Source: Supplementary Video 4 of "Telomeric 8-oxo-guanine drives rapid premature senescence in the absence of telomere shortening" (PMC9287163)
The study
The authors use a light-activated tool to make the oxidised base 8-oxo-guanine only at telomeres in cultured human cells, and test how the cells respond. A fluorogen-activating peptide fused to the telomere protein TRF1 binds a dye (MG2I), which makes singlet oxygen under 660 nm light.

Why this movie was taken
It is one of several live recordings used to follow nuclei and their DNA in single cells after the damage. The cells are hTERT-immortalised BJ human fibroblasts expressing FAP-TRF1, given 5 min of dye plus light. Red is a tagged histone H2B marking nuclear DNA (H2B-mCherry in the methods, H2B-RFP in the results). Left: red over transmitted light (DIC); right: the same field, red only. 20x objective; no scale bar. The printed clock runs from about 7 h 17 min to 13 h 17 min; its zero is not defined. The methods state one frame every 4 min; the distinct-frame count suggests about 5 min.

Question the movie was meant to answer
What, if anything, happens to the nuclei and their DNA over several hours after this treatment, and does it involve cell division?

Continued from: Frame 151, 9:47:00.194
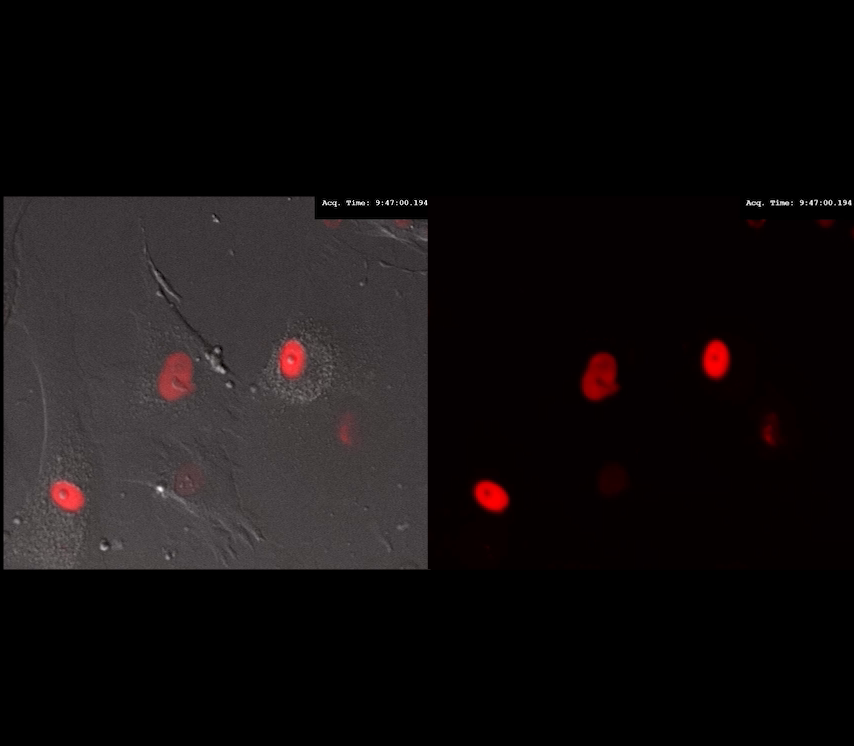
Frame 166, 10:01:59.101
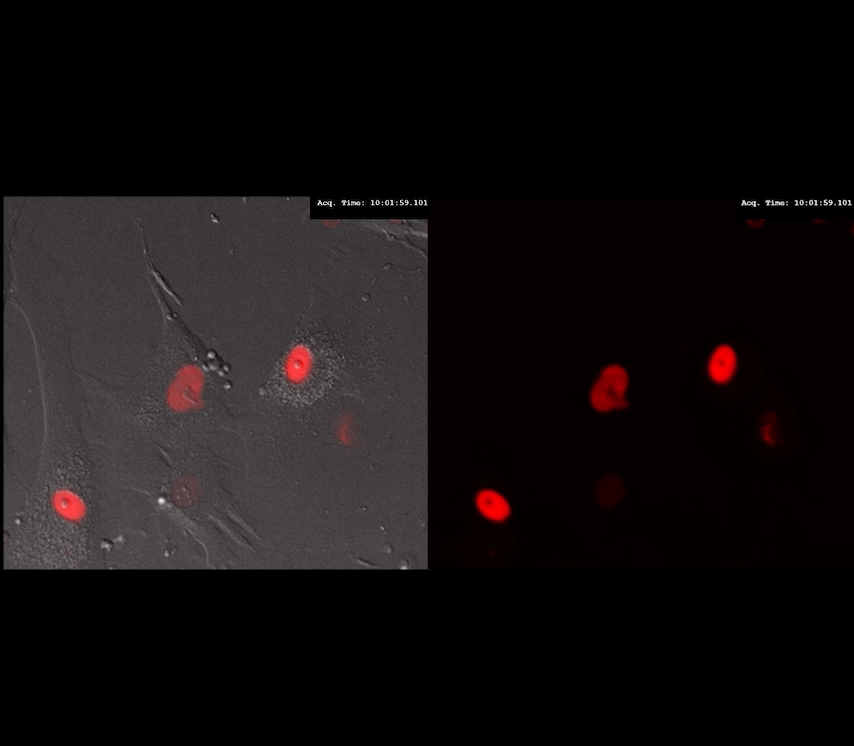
The herniated nucleus is being carved into a flap. Over the first five to ten minutes the H2B-poor crease widens from a thin line into a wedge that runs from the dark spot toward the margin, on the smaller-lobe side of the bud. A notch deepens where it nears the edge, so the bud now looks like a short arm attached mainly along the larger lobe. This favours an envelope infolding that lets cytoplasm in beside the chromatin, and the earlier picture of a simple outward bleb was probably incomplete. The arm stays continuous with the nucleus, so this is still not a micronucleus, although a narrower attachment could make pinching off easier.

The nucleus moves about 0.3 of its length, carrying bud and crease with it. The nearby refractile bodies separate into a cluster of spheres, possibly membrane blebs or adherent debris, but do not follow it.

The arc between the lobes is fainter. Chromatin stays diffuse, and the bright nuclei drift about 0.2 lengths, still oval, without mitosis.

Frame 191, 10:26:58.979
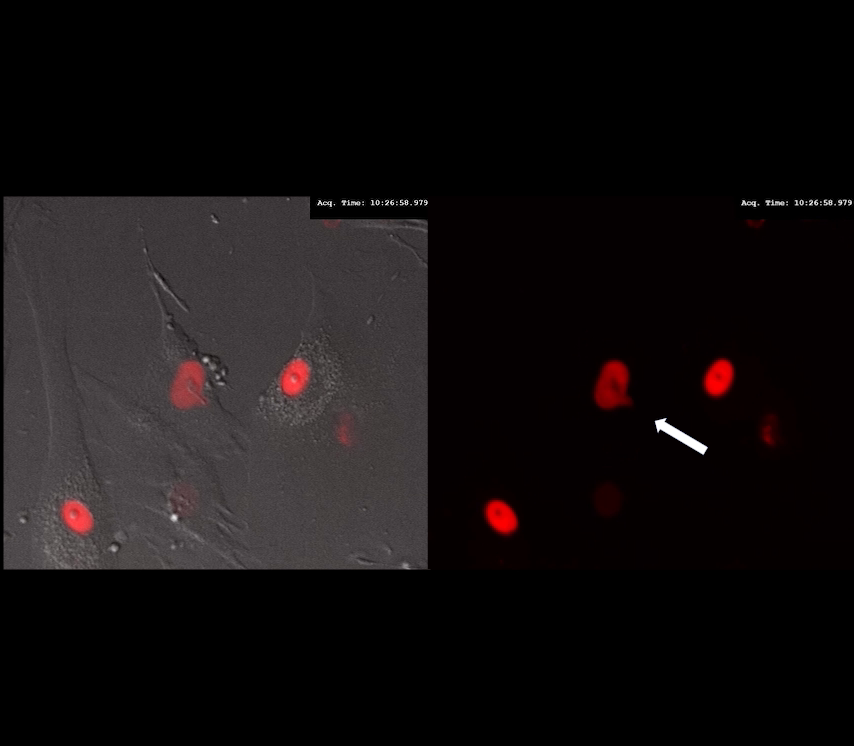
The herniated nucleus is lengthening its chromatin arm. Between about 10:02 and 10:17 the arm's reach grows by nearly half, from about 0.09 to 0.13 nuclear lengths, as it tapers into a thinner, dimmer-tipped point angled away from the smaller lobe; it then holds. The DIC ridge that begins at the dark spot now runs as a straight rod to the arm's tip. Real growth with a rod inside suggests something drawn out or pushed along that axis, such as a tubular infolding or a strand of nuclear material, although a flap turning edge-on could add to it. The arrow returns near the arm, but the H2B signal shows no separate fragment there, so there is still no micronucleus.

The nucleus also bends briefly. From about 10:07 to 10:17 an H2B-poor band crosses it between the dark spot and a waist opposite the arm, then fades. The notch beside the arm stays at least as deep as before, while the arm's base remains broad. The nucleus shifts only slightly, so large displacement is not needed for this reshaping.

Both bright-nucleus fibroblasts crawl about a third of a nuclear length, their nuclei oval and their granular cytoplasm travelling with them. No clearly followed cell enters mitosis.

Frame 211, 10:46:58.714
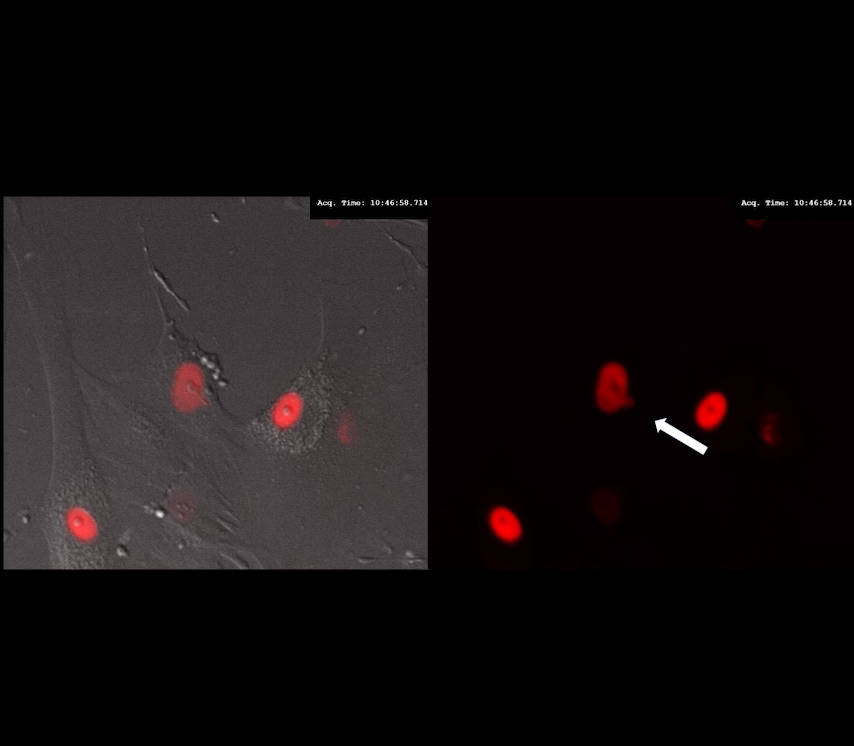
The deformed nucleus holds its chromatin arm for another 20 minutes, with neither pinching-off nor clear retraction. The arm stays broadly attached to the larger lobe and its tip looks slightly blunter, a change too small to separate from tilt at 20x. The dark spot and H2B-poor crease also persist, with the rod still running from spot to arm in DIC, so the internal structure seems to be stable for now. A growing pull on the arm would be expected to lengthen it, so an arm held by the nucleus's own fold, or by a balanced pull, is the better reading. There is still no micronucleus.

The neighbouring bright-nucleus fibroblast crawls steadily alongside this cell, hardly closing on it, and covers about 0.8 nuclear lengths. A thin process trails behind it and its granular cytoplasm is drawn out rearward, yet its nucleus stays oval, so even this faster migration does not deform it. Chromatin remains diffuse in the clearly followed cells, without mitosis.

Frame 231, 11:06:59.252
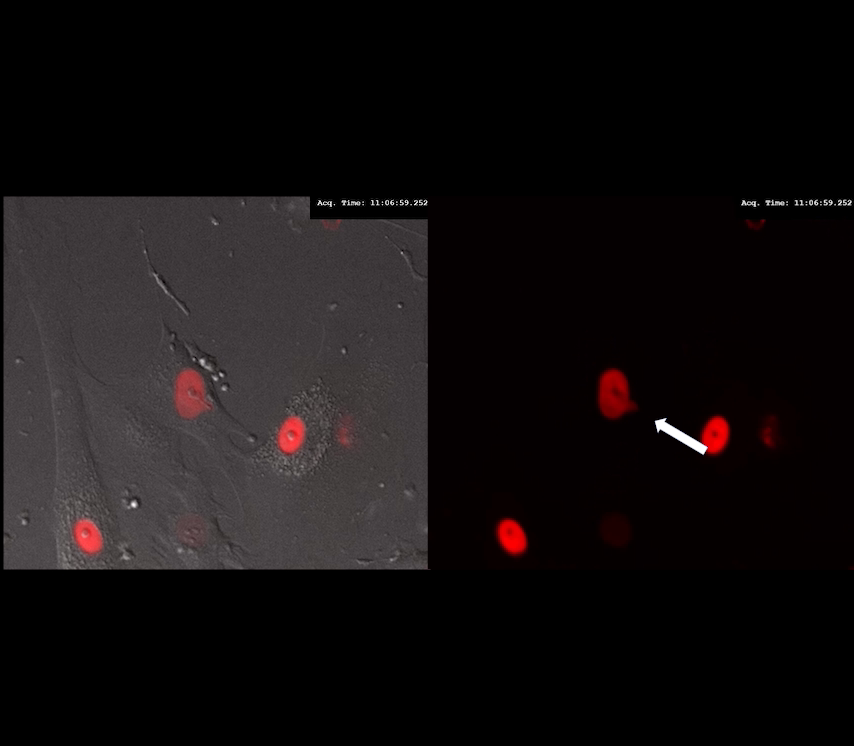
The deformed nucleus keeps its chromatin arm at an unchanged length. Its dim tip fluctuates by about 0.02 nuclear lengths from one five-minute image to the next, without a sustained gain, and its broad base stays joined to the larger lobe. Continued pulling is therefore not evident; the arm looks like a settled shape, with small tilts or focus changes accounting for the variation. The H2B-poor dark spot and crease stay beside the arm as the nucleus shifts about 0.1 of its length, which again suggests a stable internal structure. There is no gap, and so no micronucleus.

The neighbouring bright-nucleus fibroblast crawls a further 0.6 nuclear lengths, on past the deformed cell. Its nucleus turns but stays oval, and its granular cytoplasm still trails behind.

The low-H2B nucleus also moves more than half its length, much of it within about five minutes. It keeps its outline, supporting the view that it is a true nucleus, probably in a motile cell. Chromatin stays diffuse in the clearly followed cells, so none has entered mitosis.

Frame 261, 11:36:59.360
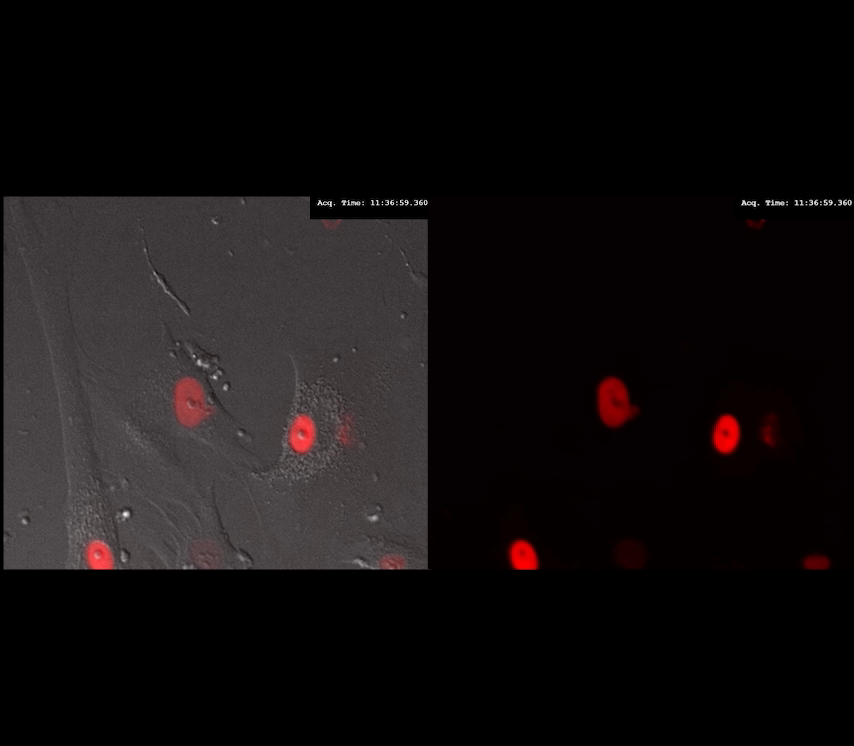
The deformed nucleus keeps its tapered chromatin arm for another 30 minutes, and no neck forms. The arm remains widest at its base and narrows steadily to the tip, with its reach unchanged within the usual variation, so neither pinching-off nor outward pulling is advancing. The margin on the smaller-lobe side indents slightly more where arm meets nucleus, and a small refractile body lies in that angle, so local cytoplasm could be pressing there. H2B signal bridges the whole broad base, so no micronucleus has formed. The H2B-poor spot and crease persist beside it, and the rod inside the arm becomes wavy in DIC, as the nucleus moves about 0.15 of its length.

The bright-nucleus fibroblasts crawl about a quarter and half a nuclear length without budding, one of them starting to leave the field, and the low-H2B nucleus moves too. Another nucleus enters the field travelling a different way, which argues against stage drift. Chromatin stays diffuse in the clearly followed cells, so the arm is being kept in interphase.

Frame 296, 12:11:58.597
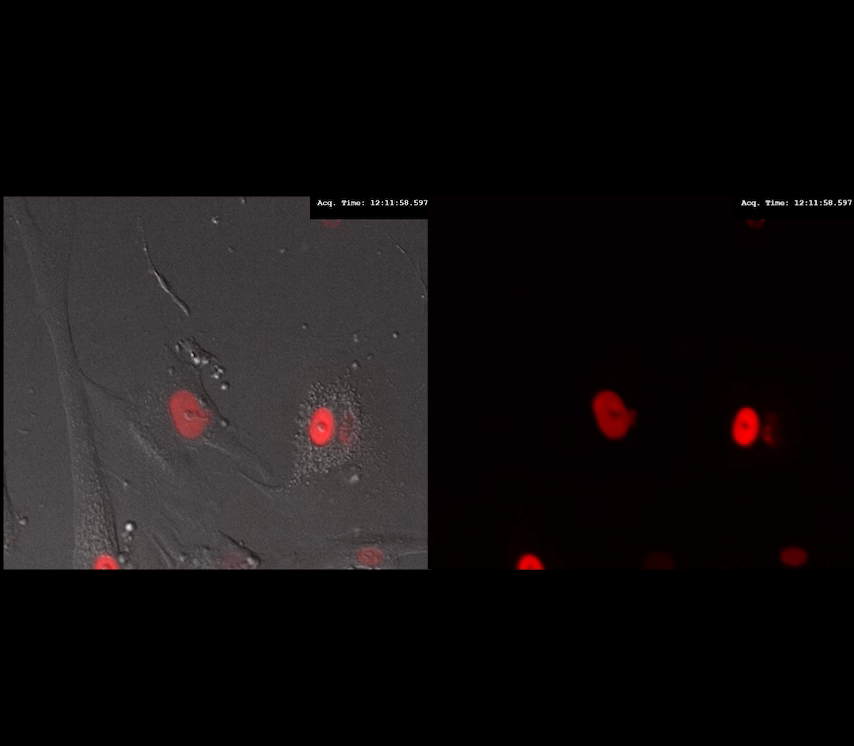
The deformed nucleus shortens its chromatin arm into a blunt knob. The arm stays pointed and full-length until about 11:52, then loses roughly 40% of its reach by about 12:02 and broadens into a squared-off stub, which recovers only a little by the end. The nucleus turns by about 15 degrees and shifts about a quarter of its length, taking the H2B-poor spot and crease with it. Turning in the plane of the dish would not shorten the arm and the nucleus keeps its area, so partial retraction or folding of the arm's tip is likely, though a local tilt is possible. A relaxing pull or a collapsing flap would both do this. H2B signal still bridges the base, so there is no micronucleus.

The neighbouring bright-nucleus fibroblast reorganises its motility. Its thin process disappears, probably by retraction, and its nucleus moves about half a length away from the deformed cell, becoming more centred in the granular cytoplasm that had trailed it. Probably this cell is repolarising. It nears the patchy signal, which barely moves and so is probably not attached to this nucleus.

The clearly followed chromatin remains diffuse, without mitosis.

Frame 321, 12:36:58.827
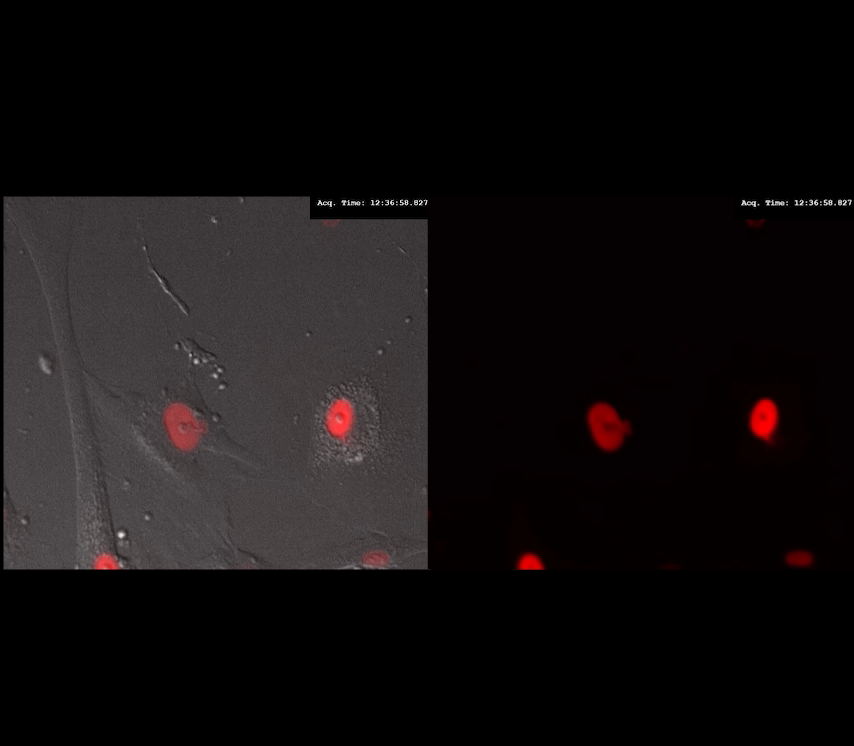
The neighbouring bright-nucleus fibroblast carries its nucleus over the nearly stationary patchy signal. The nucleus advances steadily by about half its length, hiding the upper part of the patch within ten minutes and leaving only a short tail beside it at the end. That tail resembles a new herniation, but it was separate material before the nucleus arrived, so overlap is the better reading. The patch could be debris on the dish, or material held in this cell's cytoplasm; 20x cannot separate these.

The same cell loses its thin link toward the deformed cell at about 12:27 to 12:32, and its granular cytoplasm becomes more compact. This probably reflects release of a rear adhesion, so the repolarisation I suggested continues, and the process I called gone had not been its last.

The deformed nucleus shifts about a quarter of its length with knob, dark spot and crease in place. The knob looks slightly more notched but remains bridged by H2B, so no micronucleus has formed, and chromatin in the clearly followed cells stays diffuse.

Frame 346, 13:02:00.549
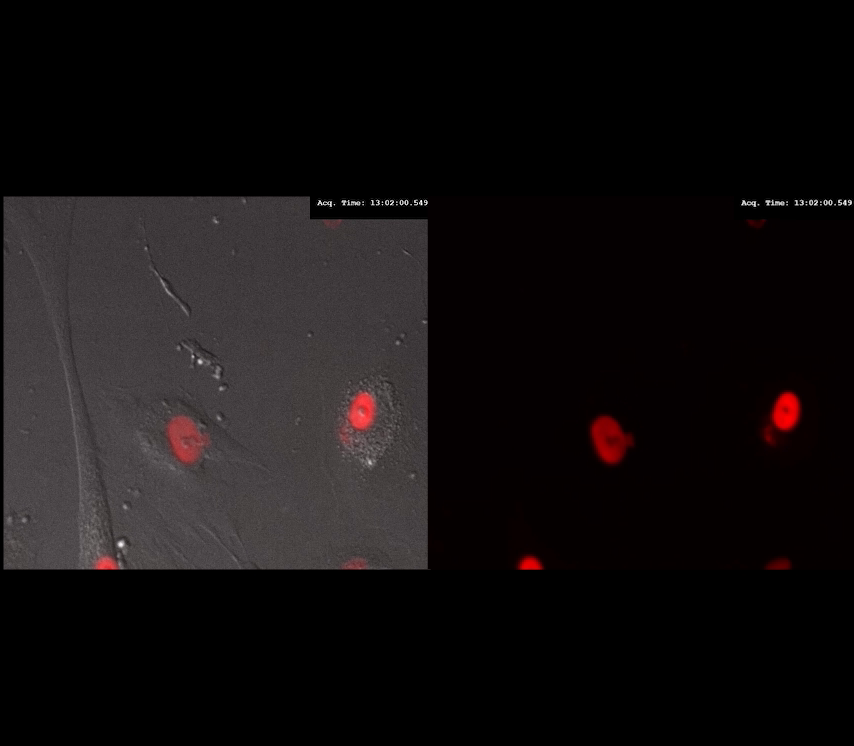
The bright-nucleus fibroblast crawls off the patchy signal, which stays where it was. Its nucleus advances steadily by about 0.6 of its length, and by about 12:57 a dark gap separates it from the patch. Seen alone, this would resemble a fragment pinching off. The patch holds its place before, during and after the overlap, however, so no chromatin has visibly left this nucleus. The granular cytoplasm also moves on, leaving the patch at its rear edge, which favours material on the dish over cargo in the cytoplasm.

The deformed nucleus shifts about a quarter of its length with its knob, dark spot and crease. The knob's outline varies slightly, but H2B still bridges its base, so there is no micronucleus. This cell's thin processes become less distinct and its cytoplasm looks rounder around the nucleus, probably through partial retraction. The knob does not change with that, so tension through those processes probably does not maintain it. Chromatin stays diffuse, without mitosis.

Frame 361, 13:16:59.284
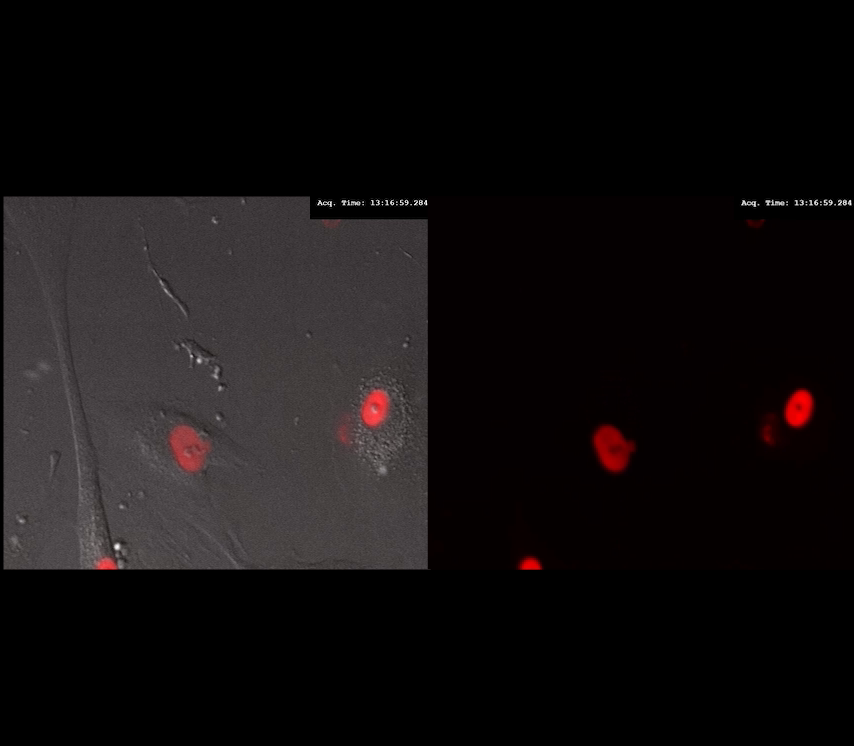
The bright-nucleus fibroblast keeps crawling away, and the patchy signal's upper part reappears where its nucleus had hidden it. The nucleus moves about a third of its length, with its granular cytoplasm, while the patch stays put. This strengthens the overlap reading and material on the dish, although very thin cell margin over the patch cannot be excluded.

The deformed nucleus shifts about 0.2 of its length and still carries its H2B-bridged knob and crease. The knob ends slightly blunter, within its earlier variation. The nucleus that had entered the field earlier now leaves it, while dish debris stays, so its cell probably migrated.

Over the six recorded hours, one nucleus folded around granules of its own cytoplasm, budded and kept that protrusion for about five hours with uncondensed chromatin, so a lasting chromatin protrusion can arise in interphase without division. I saw no micronucleus detach. An envelope weakness or stable infolding probably sustains the knob, but without untreated cells or a telomere marker, this movie cannot attribute it to 8-oxo-guanine.

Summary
H2B marks chromatin in these fibroblasts, while telomeres, shelterin-bound TRF1 and 8-oxo-guanine stay unseen. At 7:17 one large, dim nucleus has a shallow notch beside refractile granules. As the nucleus moves onto these nearly stationary granules, the notch deepens into a cleft by 7:47 and a nearly closed, H2B-poor pocket by 8:17. The granules cross from the notched side to the opposite side, where the cleft opens from 8:27 and closes by 8:57. A dim chromatin bud emerges on that opposite side at about 8:07 and lengthens by 8:52. From then the nucleus unfolds and flattens while the bud persists. An H2B-poor streak grows from the dark spot to the bud's base from about 8:42, and the bud lengthens into a tapered arm by 10:17, which holds until about 11:52, then shortens into a blunt knob by 12:02. It is still bridged to the nucleus at 13:17. Envelope weakness, a stable infolding, or both could sustain it. Two neighbouring fibroblasts crawl, carrying smooth, oval nuclei with them, so migration alone does not deform a nucleus here. Chromatin stays uncondensed in every clearly followed cell.

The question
The movie answers this partly. One nucleus folded, budded chromatin and kept the protrusion for about five hours, without chromosome condensation or division. Frames at 7:17 (no bud), 8:07 (first bud), 8:27 (bud, arrowed), 9:47 (crease), 10:27 (tapered arm, arrowed) and 13:17 (attached knob) show this. Dividing cells in this study's other recordings condense their H2B signal and can visibly round up, which no clearly followed cell does here, so budding without mitosis during the recording is clear for this cell. The bud never visibly detached, so the movie does not show a micronucleus being released, and a thin bridge or overlap is hard to judge at 20x. In HeLa cells under replication stress, interphase buds were also common and their conversion to micronuclei rare (PMC2851613). Division before recording cannot be excluded, and its contribution to the initial notch is unknown. With no untreated cells or telomere marker, neither the cause nor the bud's telomere content is shown.

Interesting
1. Cytoplasmic granules cross the nucleus as it folds, and the bud appears beside the place where one of them reaches the far margin. Their passage may press the fold and strain or thin the lamina there. Confidence in the order is high, in the cause low, with one cell. Live lamin A/B1 and organelle imaging in confocal stacks would show whether the granules pass through a fold or across one face, and a nuclear-import reporter would reveal rupture.

2. The bud outlasts the deep fold, and neither separation from the refractile bodies nor partial loss of cell processes visibly changes it. A rod-like ridge in DIC runs from the nucleolus-like dark spot into the arm, alongside the H2B-poor crease. It may be a tubular envelope infolding, a type that often contacts nucleoli (PMC9243388), or nucleolar material drawn toward the arm. Confidence is moderate that the bud persists without those pulls, low on its structure. Confocal stacks with lamin, nucleolar and DNA markers would separate these.

3. Among clearly followed cells, only the larger, dimmer nucleus deforms. It covers about 1.3 times the area of its neighbours and might be in G2, tetraploid, or lamin-poor, as in senescence. Confidence is low, since H2B brightness probably reflects expression. DNA content, cell-cycle reporters and lamin B1 staining, with untreated, dye-only and light-only controls, would test this across many cells.

